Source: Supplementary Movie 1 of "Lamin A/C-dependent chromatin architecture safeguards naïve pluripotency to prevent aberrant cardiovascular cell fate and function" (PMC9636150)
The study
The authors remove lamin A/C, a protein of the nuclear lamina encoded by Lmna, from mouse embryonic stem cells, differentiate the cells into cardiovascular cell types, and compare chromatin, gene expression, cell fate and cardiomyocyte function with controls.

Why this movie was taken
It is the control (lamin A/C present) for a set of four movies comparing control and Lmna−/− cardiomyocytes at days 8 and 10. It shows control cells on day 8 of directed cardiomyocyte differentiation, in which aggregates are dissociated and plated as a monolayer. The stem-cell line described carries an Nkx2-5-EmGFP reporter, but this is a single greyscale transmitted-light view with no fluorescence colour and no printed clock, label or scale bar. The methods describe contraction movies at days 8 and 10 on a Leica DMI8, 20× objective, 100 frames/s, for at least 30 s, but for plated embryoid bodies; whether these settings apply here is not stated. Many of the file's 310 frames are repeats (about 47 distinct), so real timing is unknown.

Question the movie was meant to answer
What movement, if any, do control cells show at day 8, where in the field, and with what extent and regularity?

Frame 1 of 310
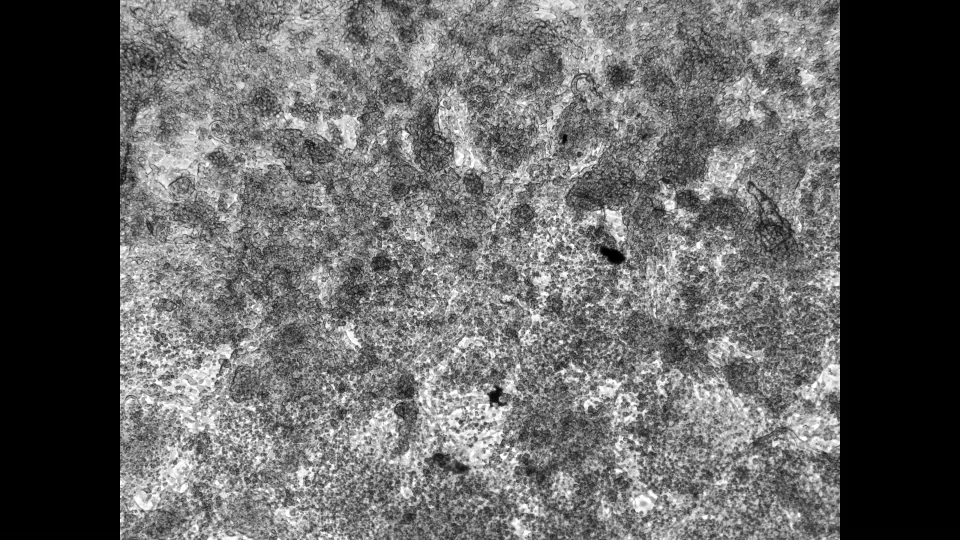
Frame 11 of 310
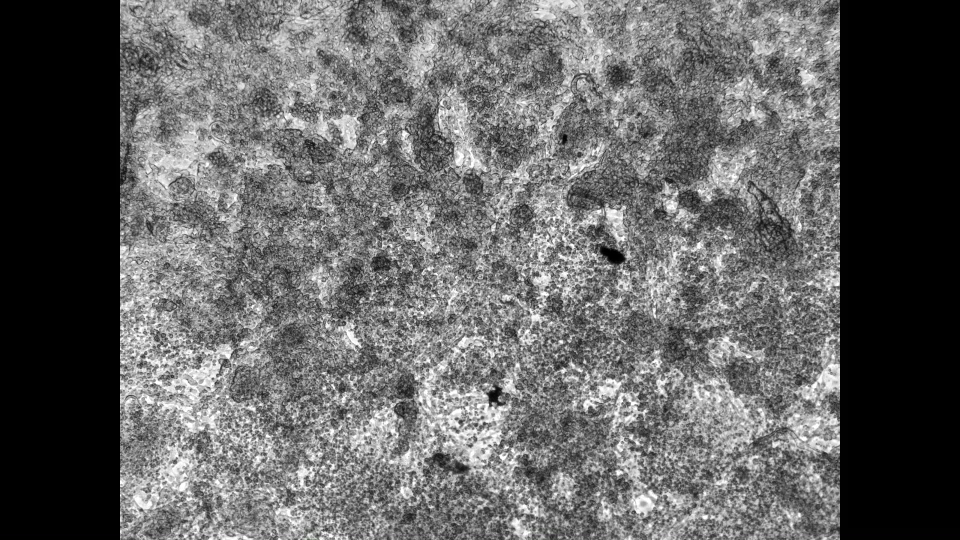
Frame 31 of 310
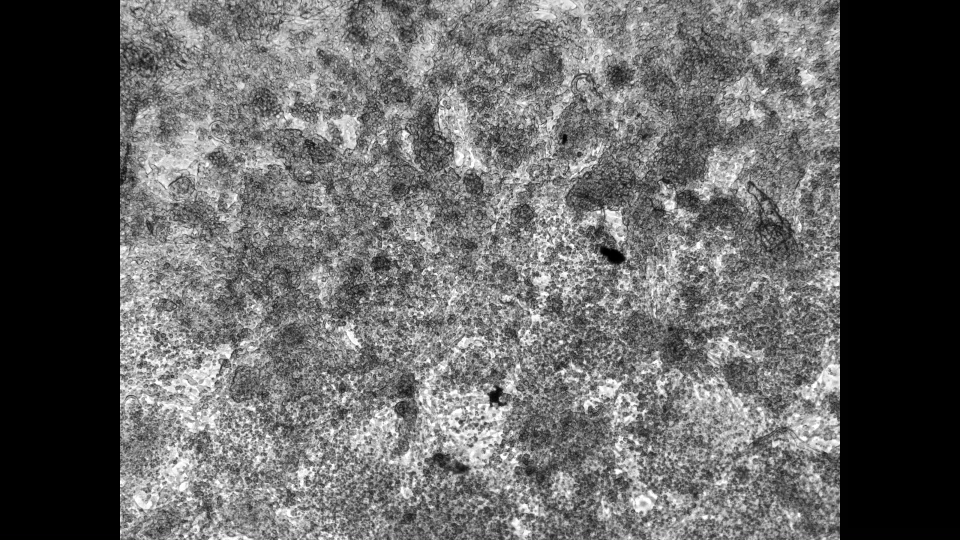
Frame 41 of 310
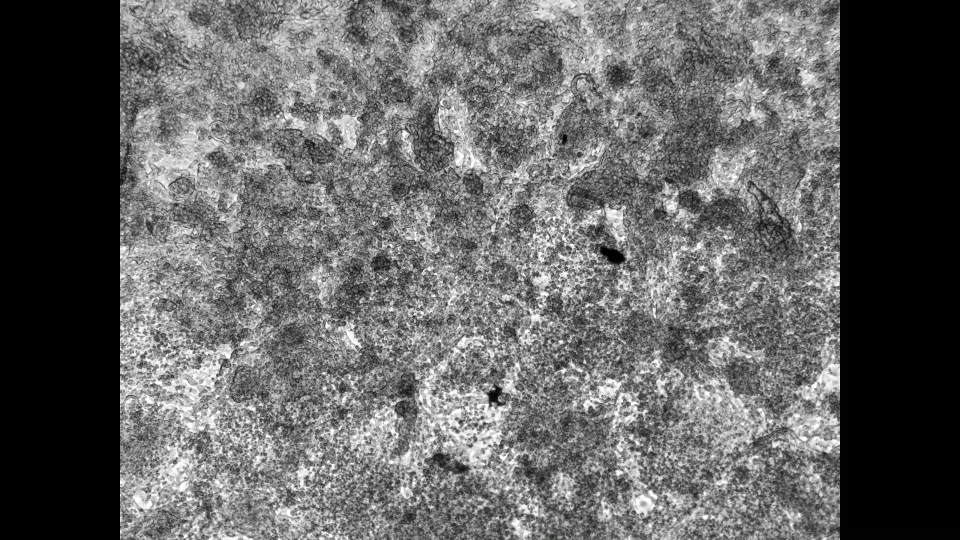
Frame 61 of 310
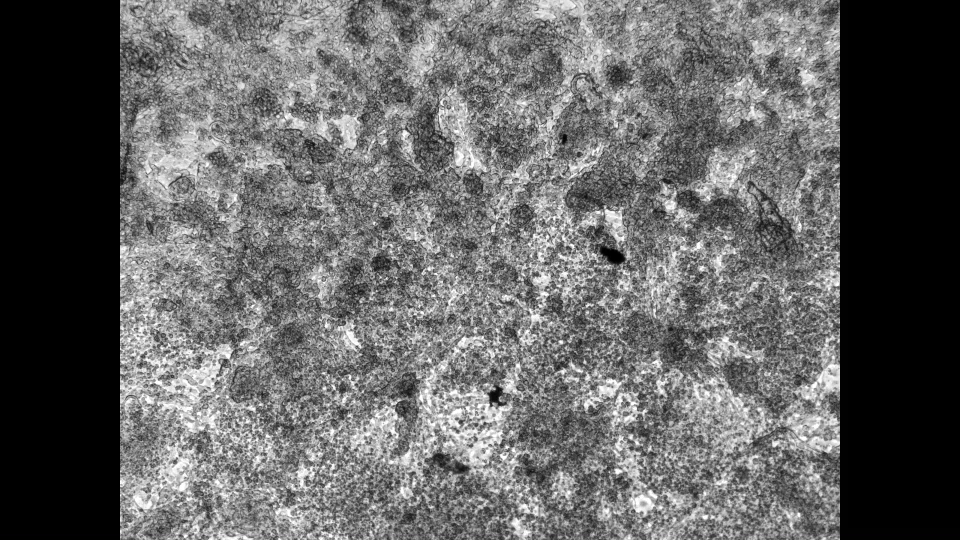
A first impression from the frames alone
One muscle region switches from apparent slow drift to abrupt beats in step with the strip side. Seen: up to about frame 161, compression in the band shifts in small steps from its lower part to its middle and then to the column, and releases gradually. The column is then still from about 171 to 221. At 231, 261 and 291 the region moves abruptly in the same pictures as the net-like strip. Inference: the cells may beat throughout, at first at nearly a whole number of cycles per ten-frame sample, so that each picture catches a slightly later phase. A later change of rate, perhaps entrainment to the strip side, would make the beats look abrupt. A genuinely slow contraction followed by recruitment into the beat is the alternative, and would be the more unusual physiology.

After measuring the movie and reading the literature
Beating heart-cell patch changes rhythm partway through movie
In one control culture of mouse stem-cell heart muscle, a patch seems to contract in slow motion and then switches to quick beats in time with its neighbour; the slow motion is probably a strobe effect of too few pictures, while the change of rhythm is probably real and of a familiar kind.

The decisive test, full-rate video with a known clock, cannot be run: the file has 31 different pictures of unknown spacing, each held for ten frames. What follows is one patch, in one control movie, with one switch.

In a sheet of day-8 control heart-muscle cells, several patches shorten at different moments. In the centre, shortening appears in the lower band (f1-f61), moves to the middle and the dense column (peak near f111), then to tissue left of the column (f141-f181). The column is still over f171-f221, then moves abruptly at f231 and f261; at f291 the lower band carries the beat. The net-like strip moves in those same three pictures. Without motion tracking, 42 of 108 blocks across the field gain a short repeat late, 5 lose one and 43 keep theirs; in the other three movies 0, 3 and 1 of 108 gain one. The observation is confirmed, except that the column's release is not gradual and the left of the patch is not fully still.

The slow phase is probably a strobe effect. Two late pictures taken back to back, f291 and f301, match early pictures f41 and f151 (r 0.92, 0.91; nulls at most 0.58). Eleven early pictures of sequence are crossed in one. The other two strong late pictures match poorly whole (0.83, 0.76), but each half matches an early phase (0.88-0.94), at different phases, so the timing between top and bottom has changed. The Lmna-/- day-8 movie alternates from picture to picture, showing how coarse these exports can be.

Several results go against this reading. Weak late movements (f201, f211, f271) match early phases badly. The slow rise and fast fall of the early pulses (9 of 11 patches) looked like a reversed beat beside Movie 3 (22 of 244), but Movie 4 shows it in 272 of 383, so it proves little. At 0.1 s per picture strobing would need about 580 beats per minute. A truly slow contraction therefore stays at about 25%.

Strobing alone gives a constant step, so the change near f200-f230 points to a real change of rhythm; the blocks that keep their repeat argue against a changed picture rate. Its cause is untested. Only three beats coincide with the right side, and the centre's pattern changes among them, so entrainment is undecided.

The paper does not report it: its figures show single regular control traces, beating percentages or gene expression. Several sites and changes of driver in cultured heart sheets are known (PMC4452796), and so is aliasing. What is left is one more example, and a caution against reading speed from this file.

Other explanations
1. Truly slow contraction, then recruitment into the fast beat: about 25%. For: unknown time base; at 0.1 s per picture strobing is implausible. Against: the same local deformations appear later within single pictures, and it needs contractions about seven times longer than those of adjacent muscle. Not excluded.

2. Strobing with no change of rhythm: about 5%. Against: one fixed rate sampled at a fixed interval gives one constant step, but the centre goes from smooth to period 3.

3. Cut, pause or resampling at about f170-f230: about 5%. For: quiet pictures in the centre and a slip on the right at the same time. Against: right-side spacing, framing and 10-frame holds are the same before and after. A splice of two stretches at one rate is not excluded.

4. Passive pulling by neighbours: contributes, not sufficient; column and middle show their own compression at f231/f261 (2.2-2.6% and 1.6-1.9%).

5. Chance coincidence rather than entrainment: cannot be separated with 3 shared beats. Against locking: the centre pattern changes between f231 and f291 (r 0.32) while the right stays similar (0.76), and top and bottom phases shift beat to beat.

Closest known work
Nearest: PMC4452796 (opened, passages). Neonatal rat cardiomyocyte monolayers have on average 1.3 activation sites on glass and 2.8 on PDMS within 30 s, and the driving site changes during a recording. Same: several sites, spontaneous change of driver. Differs: calcium mapping with a known clock, rat neonatal cells. Left as new: only that a similar event appears in a day-8 mouse ES-cell control sheet, in one movie.

PMC8178324 (opened, passages): heart-cell clusters with different intervals synchronise on contact, at a slower rate. Same: two groups share one rhythm. Differs: deliberate contact.

PMC517946 (opened, passages): two independently beating rat myocytes synchronise after one stops, then follows. Same: pause then shared rhythm. Differs: single cells, by 90 minutes.

PMC7720908 (opened, passages): temporal aliasing in microscopy; a fast grid looks slow, and strobed beating-heart motion cannot be trusted. Same artefact, other sample.

PMC5805275 (opened, passage): MUSCLEMOTION recommends more than 70 frames/s.

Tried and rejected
NMF mixed phases, so region traces and phase matching were used; the first NMF script failed. Drift rejected. Dependence on reference or flow rejected for f291 and f301. Pulse asymmetry was first taken as evidence for reversed strobing; downgraded because Movie 4 shows it in 272 of 383 patches. The 11/36-cycle step model dropped because f271 does not fit. Whole-centre matching failed for f231 and f261; split halves match, at different phases. Time base from Supplementary Fig. 8 not adopted: Movie 3 (about 114 file frames per beat) is near the day-10 trace (about 120 units), but Movie 1 (about 32) does not fit the day-8 trace.

